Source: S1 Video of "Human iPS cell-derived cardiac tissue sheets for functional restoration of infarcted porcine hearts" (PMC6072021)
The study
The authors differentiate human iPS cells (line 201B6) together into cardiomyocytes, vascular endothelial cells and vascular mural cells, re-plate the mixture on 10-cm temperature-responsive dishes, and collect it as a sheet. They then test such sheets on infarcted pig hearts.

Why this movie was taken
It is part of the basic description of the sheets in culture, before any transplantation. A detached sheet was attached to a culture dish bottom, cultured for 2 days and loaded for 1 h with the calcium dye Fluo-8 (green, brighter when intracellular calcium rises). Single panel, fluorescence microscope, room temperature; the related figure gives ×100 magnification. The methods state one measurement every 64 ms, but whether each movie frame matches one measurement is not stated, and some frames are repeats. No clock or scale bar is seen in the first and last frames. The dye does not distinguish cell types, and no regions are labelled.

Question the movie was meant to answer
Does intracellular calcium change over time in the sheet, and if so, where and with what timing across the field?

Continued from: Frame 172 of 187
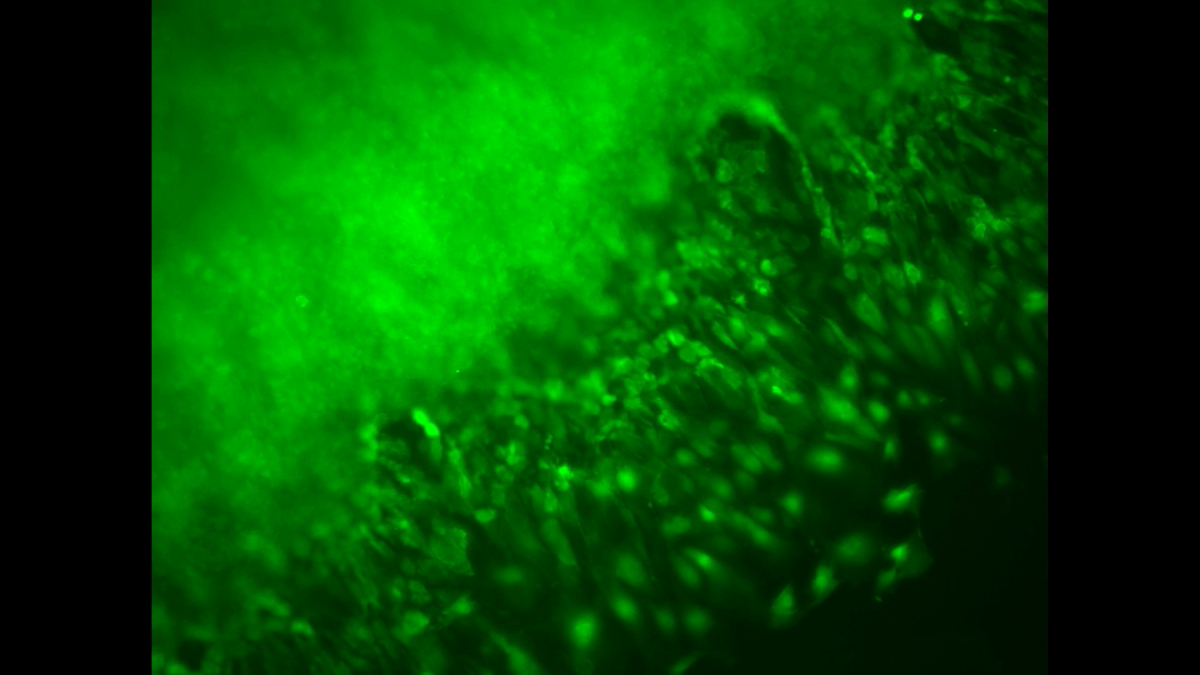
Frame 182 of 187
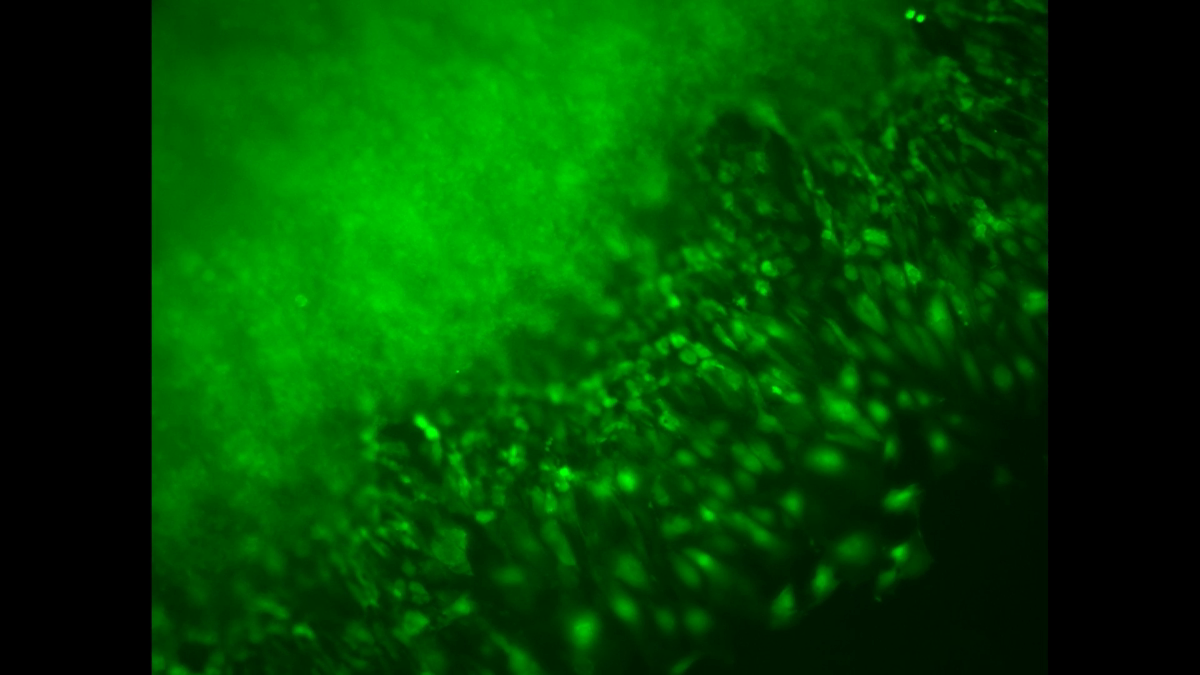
The fourth transient has peaked, and the cardiomyocytes now remove calcium faster than they release it. Fluo-8 in much of the dense sheet rises slightly beyond the previous note, then falls stepwise, while many small packed cells at the margin hold their brightness a little longer before dimming. The sheet led the margin down in the second and third beats too, so this offset recurs; later activation or slower clearance in the margin cells could explain it.

Recoil again starts late. Inner margin cells keep moving toward the sheet while it is already fading, then turn outward; by the last frame the bright pair at the sheet's edge is almost back, but cells farther along are only part of the way. The curved strand dims and loses its contracted outline step by step over the same period. This is probably cross-bridges releasing after calcium has begun to fall, with refocusing adding to the strand's dimming.

Transient and contraction keep the same course as in the second and third beats, although this beat came slightly early. Most large outermost cells stay steady and in place.

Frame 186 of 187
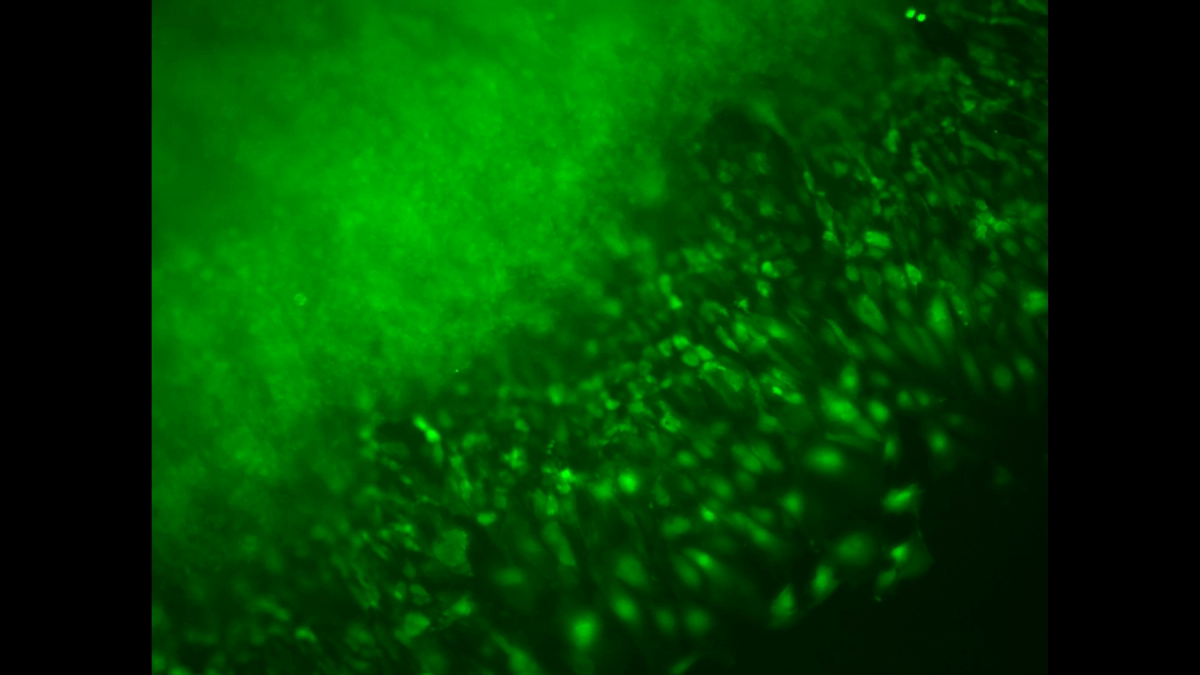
The cardiomyocytes are partway through their fourth recovery, still clearing calcium from the cytosol. Fluo-8 signal falls in small steps through the dense sheet, around the curved strand and in the small packed margin cells, and the margin still holds nearly half of its rise. Recoil continues: many inner margin cells move outward most of their remaining distance, and the sheet's grain sharpens, as cross-bridges release. The movie is about to end before this beat reaches diastole.

Most large outermost cells stay steady and took part in none of the four transients. Three neighbours at the outer rim are the exception: their Fluo-8 signal has risen slowly by about 15 to 25 percent since the start, out of step with the beats, which suggests a separate, slow calcium change.

Calcium in the responding tissue therefore cycles in repeated, shared beats: the strand's side leads each time and the far side follows. That pattern fits a coupled cardiomyocyte network bordered by probably non-muscle or uncoupled cells, but Fluo-8 cannot confirm cell identity, and the coarse sampling leaves conduction speed unmeasured.

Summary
Cardiomyocytes in this iPS-cell-derived tissue fire together in repeated, probably spontaneous beats. The movie opens on the fading tail of one calcium transient, then shows four more, first rising at frames 17, 59, 115 and 166. Each time, Fluo-8 rises abruptly in the dense sheet and the small packed margin cells, climbs for several frames, then falls slowly. The first transient's peak and early fall are missing: the movie jumps between frames 24 and 25, probably by about 14 frames. In cardiomyocytes generally, calcium entry triggers sarcoplasmic release, and SERCA and the sodium-calcium exchanger then clear it. Gap junctions probably carry excitation from cell to cell.

The tissue also contracts. Inner margin cells move toward the sheet as calcium rises (frames 59–69, 113–125 and 164–176). They turn back only after the sheet's calcium has begun to fall, yet finish their recoil before the calcium tail ends (by frames 83 and 139). Between beats many responders fade almost into the background. Most large outermost cells stay bright and steady, so they are probably non-muscle or uncoupled. The movie ends during the fourth recovery.

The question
Largely answered. Intracellular calcium clearly changes: it rises and falls in four shared transients across the sheet and inner margin, while most large outermost cells stay nearly steady. Compare the low levels at frames 57 and 113 with the high levels at 23, 67, 121 and 174.

The order is consistent. In all four upstrokes (frames 17, 59, 115 and 166), the strand, the outgrowth beyond it and the sheet beside it lead, and the far sheet and far margin follow within a fraction of one recorded image. Gaps between upstrokes are about 56 frames (allowing for the missing images), 55 and 51, so beating is fairly regular. Most images are shown twice; if each distinct image is one 64-ms measurement, which is not stated, the gaps are about 1.6–1.8 s. Conduction speed cannot be measured at this sampling without a scale, and Fluo-8 cannot identify the responding cells.

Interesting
1. The strand's side leads every beat, even within the dense sheet and before cells visibly move. A pacemaker site may lie there, or excitation may enter from beyond the field. Confidence in the order is high; in its cause it is moderate, because slow release in far cells could mimic a lead. Fast voltage mapping over a wider field, then pacing from the opposite side, should show whether the order reverses.

2. Three neighbouring cells at the outer rim brighten slowly throughout, by about 15 to 25 percent, ignoring the beats, while cells around them stay flat or fade. This may be a slow calcium rise in non-muscle cells, possibly shared between neighbours. Confidence is high that the signal rises, low on its cause, since dye handling could drift. Longer recording with a ratiometric indicator, and staining the same field for troponin T, PDGFRβ, CD31 and connexin 43, would help; the staining would also identify the steady cells among the responders.

3. In the second, third and fourth beats, calcium falls in the sheet before the margin cells. Later activation or slower clearance could cause this. Confidence is moderate that the offset is real and low on its cause, since movement and focus contribute. Ratiometric imaging with contraction blocked by blebbistatin would separate these, and SERCA inhibition would test clearance.

